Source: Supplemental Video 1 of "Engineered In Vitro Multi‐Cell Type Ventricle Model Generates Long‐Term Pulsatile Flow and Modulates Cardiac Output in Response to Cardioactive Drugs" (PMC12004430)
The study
The authors grow cardiomyocytes derived from human induced pluripotent stem cells (line NP0040-8) on a thin hemispherical silicone (PDMS) membrane coated with polydopamine and laminin 511 E8 fragments, as a model of the left ventricle. They culture the cells alone or with cardiac fibroblasts or endothelial cells, and measure beating, flow and drug responses.

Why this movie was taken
It is part of the basic description of the membrane model, probably with cardiomyocytes alone (the label says only hCM). The movie opens with a text card, followed by a single-panel brightfield view of the cells; there is no fluorescent marker. The card says the membrane is lying on, or sticking to, a glass coverslip and that the video is shown in real time. No drug treatment is mentioned. The day of culture and the frame interval are not given, and no clock is seen in the frames checked. Scale bar 100 µm.

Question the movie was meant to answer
Do the cardiomyocytes on the membrane move, and if so, how is the movement distributed across the field and in time?

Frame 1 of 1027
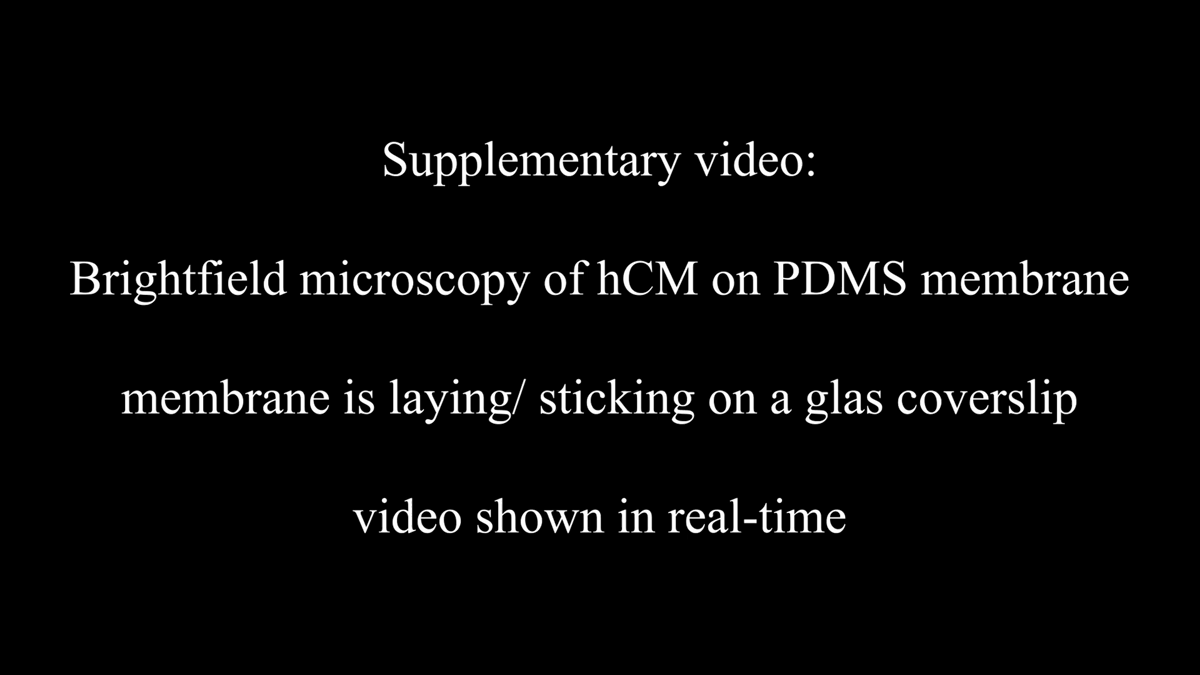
The system is a layer of human iPSC-derived cardiomyocytes held by laminin 511 E8, which laminin-binding integrins recognise (in undifferentiated iPSCs mainly α6β1; PMC6737067), on a polydopamine-primed silicone membrane. In such cells generally, spontaneous depolarisation opens L-type calcium channels, the entering calcium releases more from the sarcoplasmic reticulum, and calcium binding to troponin lets myosin pull on actin, shortening the sarcomeres. SERCA and the sodium-calcium exchanger then clear the calcium and the cell relaxes. Gap junctions pass the depolarisation between neighbours, so a well-connected sheet usually contracts almost together, whereas poorly coupled islands keep their own rhythms. iPSC-derived cardiomyocytes are typically immature and often beat without pacing.

The movie asks whether these cells move, and whether that motion is shared, local or rhythmic. The mechanics matter: the card says the membrane lies on or sticks to glass, which probably limits how far the cells can deform it, so small displacements need not mean weak force generation. Without a label, brightfield will report motion, not calcium or voltage.

The cells' present state is unknown, because this frame holds only the title card; attachment, confluence and beating cannot yet be judged. Its real-time statement means that any later rhythm should play at its natural speed.

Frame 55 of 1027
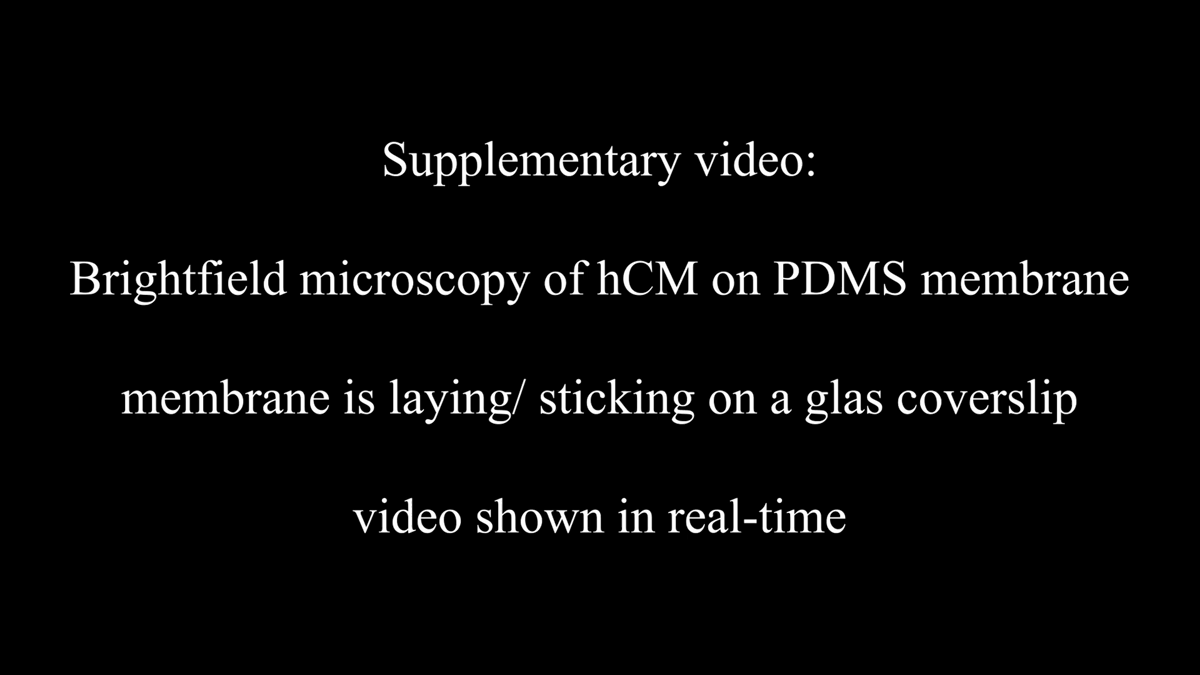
The cardiomyocytes are still out of view: the title card is unchanged across this interval, so nothing can be said yet about whether they beat, rest or hold together as a sheet. The stillness belongs to the card and is not evidence of quiescent cells; the frames spent on it should also be left out of any later count of beats or estimate of rate.

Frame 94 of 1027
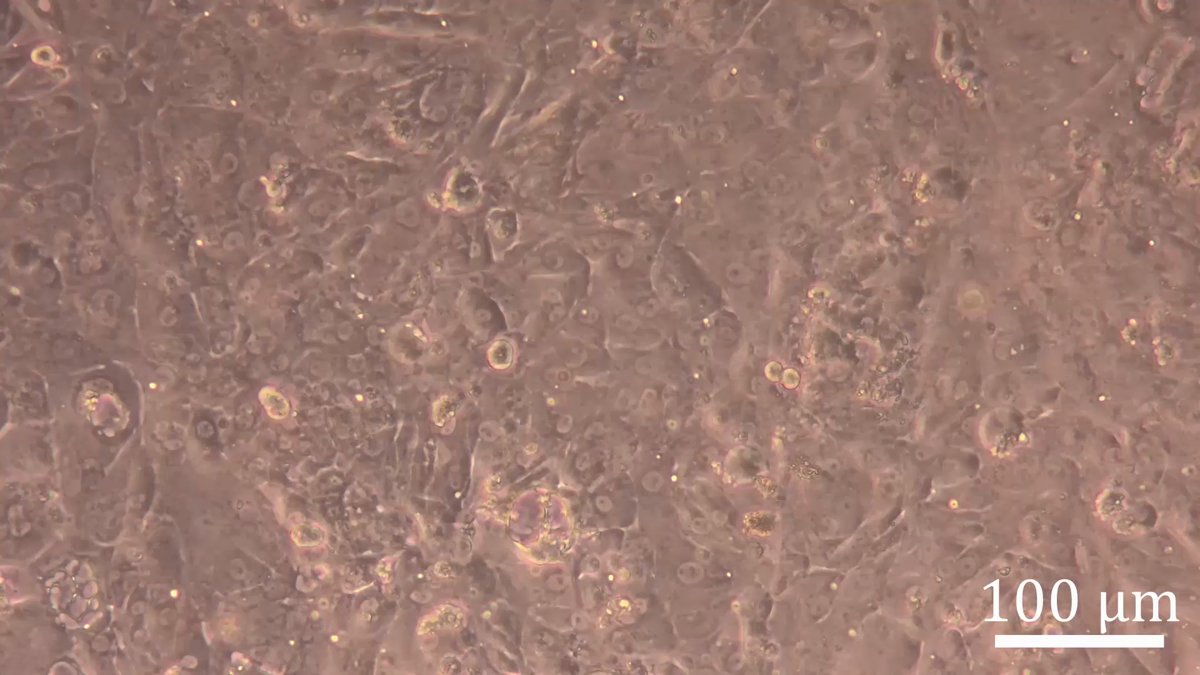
The cardiomyocytes have attached and spread into a nearly continuous sheet, so the laminin-coated membrane is supporting adhesion across this field. Most are flat, with round nuclei visible inside broad, irregular outlines and few clear gaps between neighbours. That much contact would allow gap-junction coupling, but brightfield cannot show whether the junctions are present or conducting. The cells share no common long axis, as is usual for iPSC-derived cardiomyocytes on an unpatterned surface, so any contraction would probably pull in many local directions rather than along one.

Scattered rounded, refractile cells and granular or vacuolated clusters lie among or on the flat ones; they are probably dying or poorly attached cells and debris, though small multilayered aggregates are possible. The spindle-shaped cells could be stretched cardiomyocytes or residual non-myocytes.

One view of the sheet cannot reveal beating. The "Sample 1" card suggests further samples may follow, so rhythm should be judged separately for each.

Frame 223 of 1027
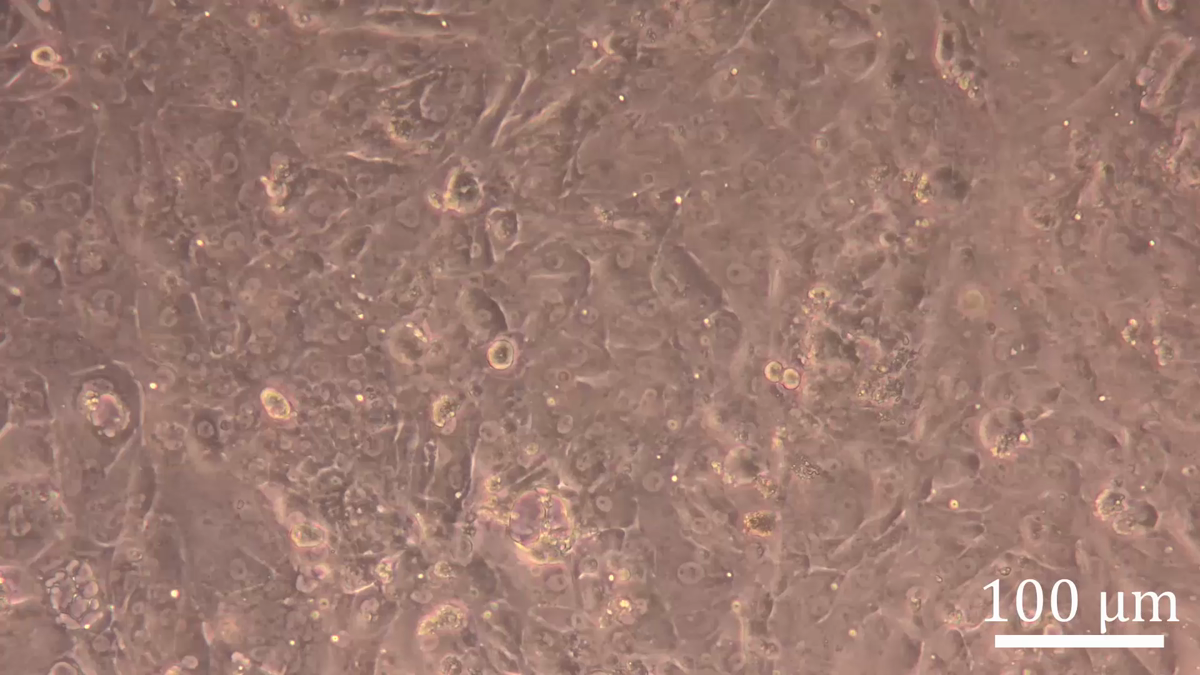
The cardiomyocyte sheet beats, rhythmically and in small local movements. Six contractions fall in this interval, peaking near frames 101, 123, 147, 169, 191 and 215, about 23 frames apart. If the movie runs at about 18 frames per second, which would give its title cards round lengths of three and two seconds, that is about 47 beats a minute. Each displacement builds over roughly 0.4 s, falls back over a similar time and is followed by a pause, as expected when calcium rises, sarcomeres shorten, and calcium is then cleared.

The movement is unevenly spread. Half of the field moves less than about 0.15 µm per beat and only about 5% moves more than 0.5 µm. The largest excursions, about 1 to 1.5 µm, lie around an elongated refractile cell with rounded cells attached, around a granular clump near it, and in small patches near the opposite edge. The refractile cells are probably carried by contracting cells beneath or beside them. The broad flat cells in the middle and the large vacuolated cluster shift by only 0.1 to 0.2 µm.

The moving patches peak almost together in every beat but move in different directions, which fits electrically coupled cells with no common axis; passive pulling through the membrane could also share the rhythm. Each patch returns to its place, so there is no lasting shortening or detachment. The glass probably holds much of the sheet still.

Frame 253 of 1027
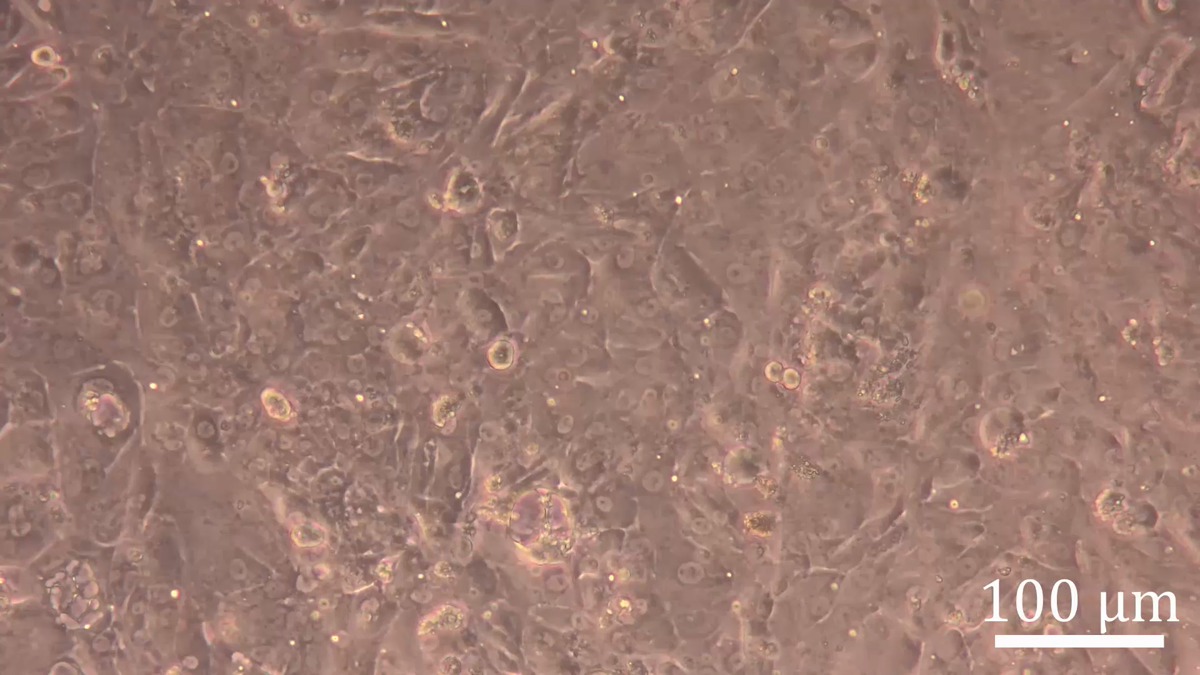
The cardiomyocyte sheet contracts once more in this short interval. From rest near frame 223 the moving patches begin to shift at about frame 231, reach their furthest point near frame 237, and are nearly back by frame 245, where they stay until frame 253. The interval lasts about 1.7 seconds at the inferred rate of about 18 frames per second, so it holds one beat and the pauses on either side of it.

The same places move by the same amount as before: the elongated refractile cell and the granular clump near it shift by about a micrometre, while most flat cells and the vacuolated cluster move by a few tenths of a micrometre or less. Such repeatability argues that these patches hold, or are attached to, the cells that shorten most effectively, and that the rest is either restrained or weakly contractile. The slow look of the return is consistent with calcium clearance and elastic recoil of the stretched neighbours and membrane, though brightfield reports only the displacement.

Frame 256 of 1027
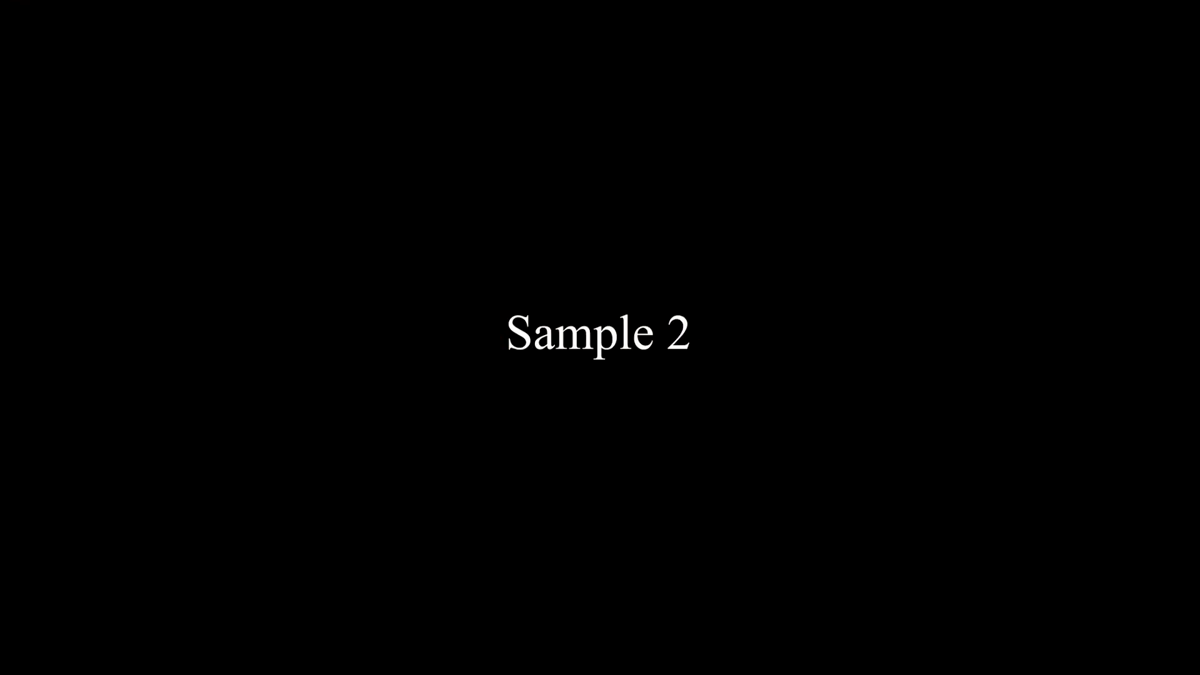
The first cardiomyocyte sheet leaves view during a pause, after seven resolved contractions. The "Sample 2" card that replaces it reveals nothing about its cells, and the cut between recordings is not a physiological change.

Over its 160 frames, about nine seconds at the inferred rate, the beats came every 22 to 24 frames with nearly constant size. A regular rhythm without pacing being mentioned is probably spontaneous pacemaking, which immature iPSC-derived cardiomyocytes commonly retain, although this movie cannot exclude external stimulation.

The card confirms that a further sample follows. Separately seeded sheets can differ in density, coupling, maturity and pacemaker activity, as well as in how firmly the membrane is held to the glass, so Sample 2 may behave differently and its resting position must be established afresh.

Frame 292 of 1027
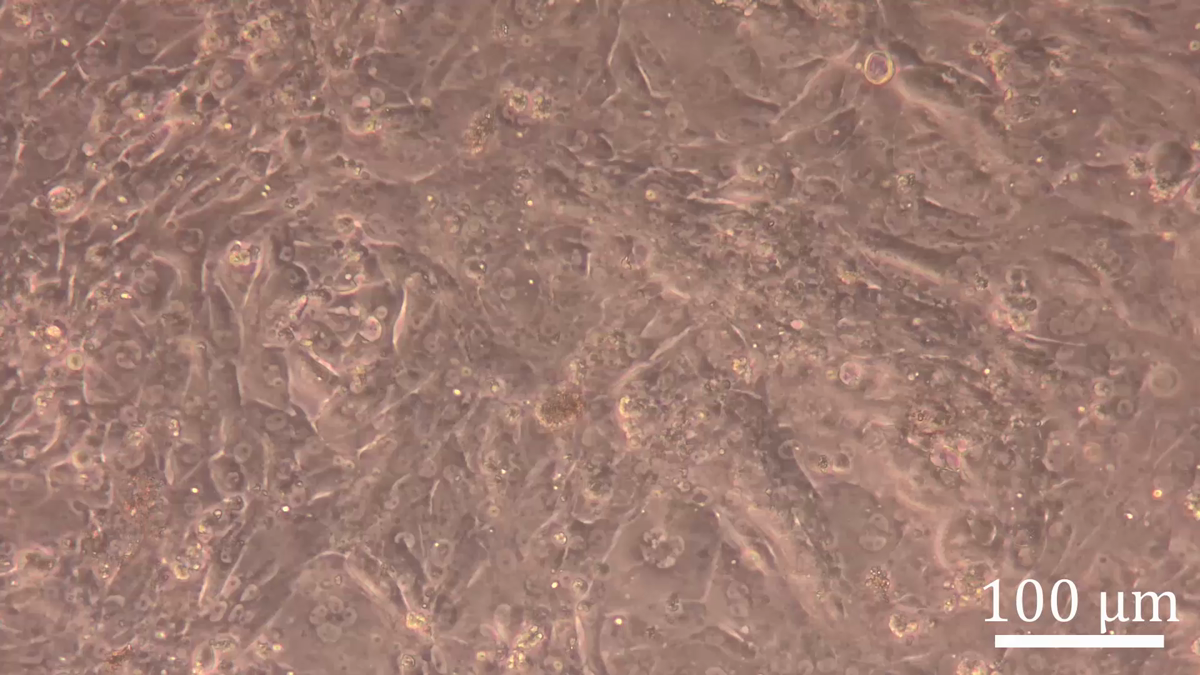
The second cardiomyocyte sheet is also attached and nearly continuous, so the laminin-coated membrane has supported adhesion in this sample too. The cells are unevenly arranged: broad, flat cells with visible round nuclei lie beside crowded, granular patches, and elongated cells form thicker strands, some converging on a crowded area near the middle of the field.

Such strands often form where cells pull on one another through their junctions and line up along the tension, so local alignment here is probably stronger than the "no common axis" pattern noted in Sample 1, though still not shared across the field. If these strands contain cardiomyocytes with aligned myofibrils, they could concentrate shortening along their length; stretched non-myocytes would look similar and would move only passively.

This is the first view of Sample 2, so it sets a reference position for the cells but cannot show whether they are beating, or whether they are relaxed or mid-twitch.

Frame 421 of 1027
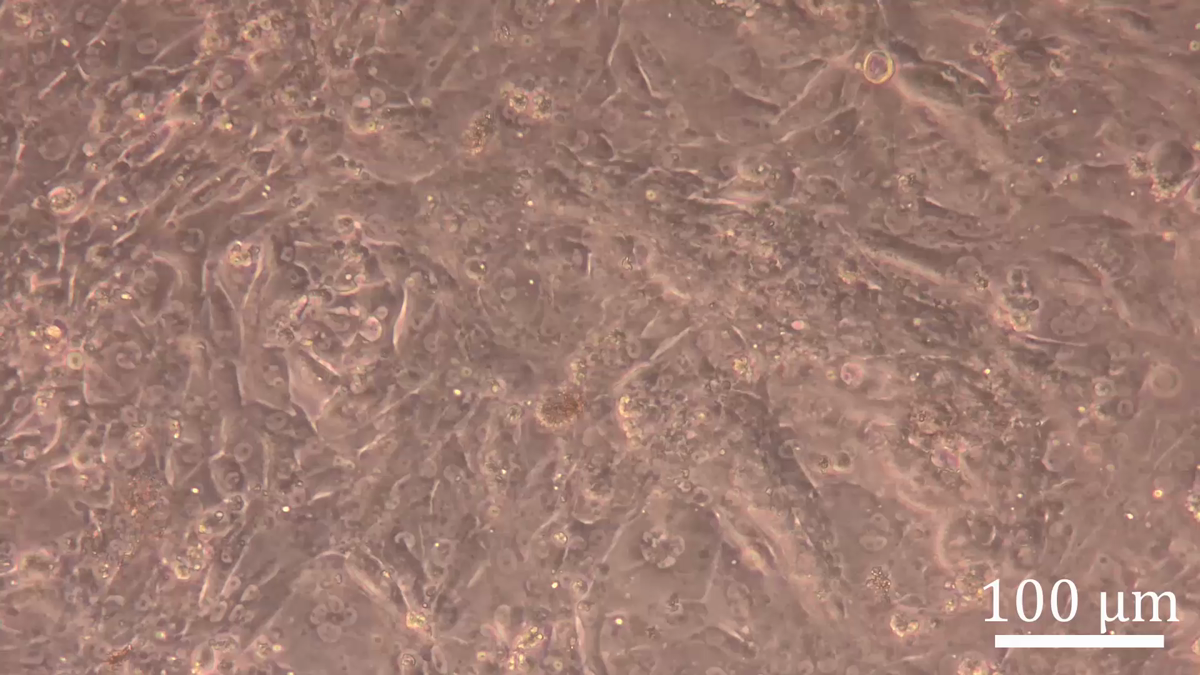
The second cardiomyocyte sheet beats too. Five complete contractions peak near frames 309, 331, 353, 377 and 399, and a sixth has begun by frame 421. They come about 23 frames apart, near 47 a minute at the inferred 18 frames per second, almost the rate of the first sheet.

The thick strand running past a ring-like round cell moves most, by roughly 1 to 1.6 µm. Its parts on either side of that cell are displaced toward it during each beat and then go back, which supports the idea that strands concentrate shortening; whether the strand itself contracts or is pulled by cells beneath is not resolved. The crowded granular patches shift by about half a micrometre, and a small group of rounded cells at the far side by a similar amount or a little more. The broad, flat cells barely move, by 0.1 to 0.2 µm.

The peaks are not all simultaneous. The granular patch beside the strands is furthest displaced some four frames before the most mobile parts of the sheet and is already sliding back while the middle is still moving, a spread of about 0.3 s. That is long for conduction across a field under a millimetre wide. A tug of war is more likely: in iPSC-cardiomyocyte layers on glass, with neighbours that differ in strength, weaker cells are stretched and movements become complex even though action potentials match (PMC9299844).

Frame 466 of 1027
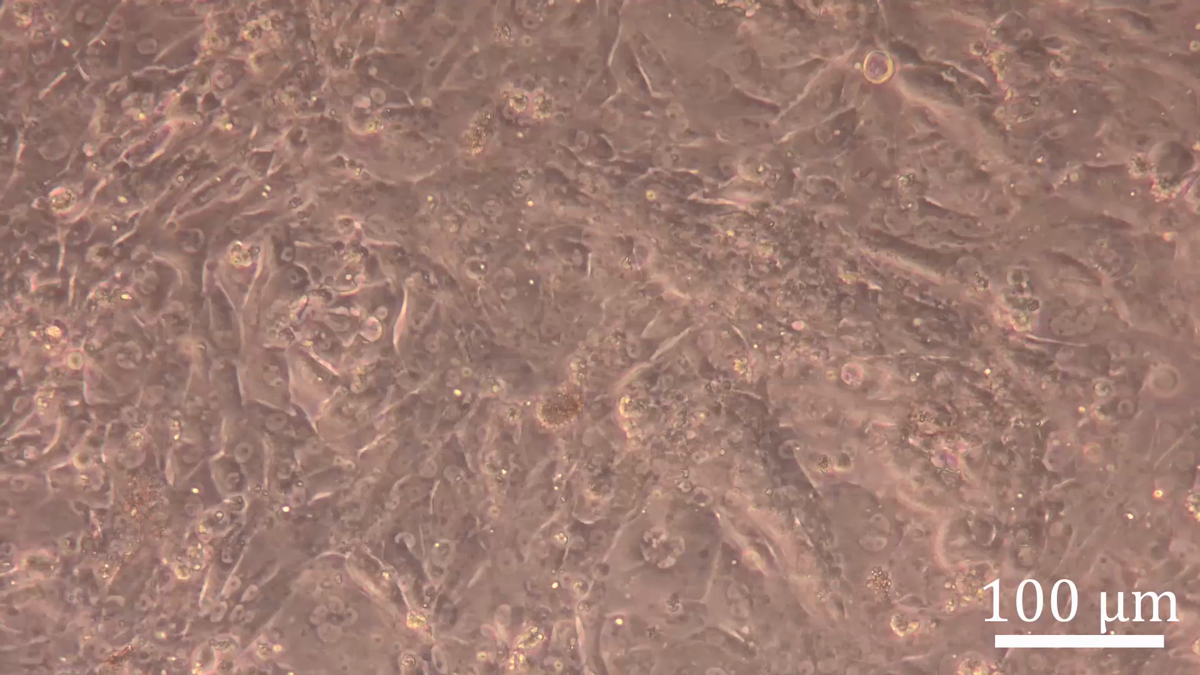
The second cardiomyocyte sheet completes two more contractions, peaking near frames 423 and 447, and is starting another by frame 465. The interval, about 2.5 seconds at the inferred rate, therefore holds about two cycles, with a pause of roughly 0.4 s between the return of one beat and the start of the next.

The strand beside the ring-like round cell again makes the largest excursion, about a micrometre, and the granular patches move by about half of that, while the broad, flat cells stay almost in place. The size and layout match the earlier beats closely, so each beat recruits the same cells and the adhesions return them to the same resting positions. A steady pattern like this argues against slow crawling or detachment as the source of the movement. It does not show which cells generate force, because a quiet cell beside a strong one is moved passively.

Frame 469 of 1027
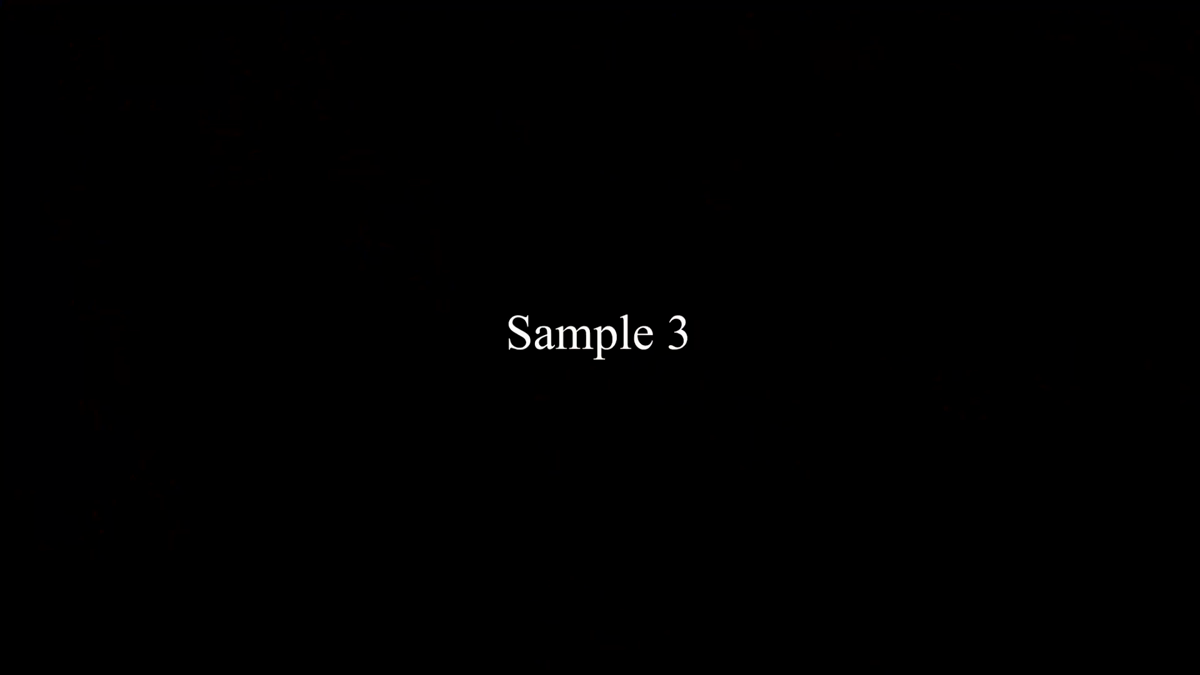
The second cardiomyocyte sheet leaves view just as another contraction begins, after seven complete beats. The "Sample 3" card shows no cells, and the abrupt cut interrupts the recording, not the rhythm.

Two sheets with different cell arrangements have now kept nearly the same rate, one beat every 22 to 24 frames, which makes a shared determinant of pacemaking likely, such as temperature, cell batch or age, or a stimulus that is not mentioned. In both sheets the movement is patchy and mostly below a micrometre. Restraint by the glass-backed membrane is a probable reason, together with immature myofibrils or unequal numbers of contracting cells; comparison with a membrane free to flex could separate these. Sample 3 needs its own resting reference before any motion is judged.

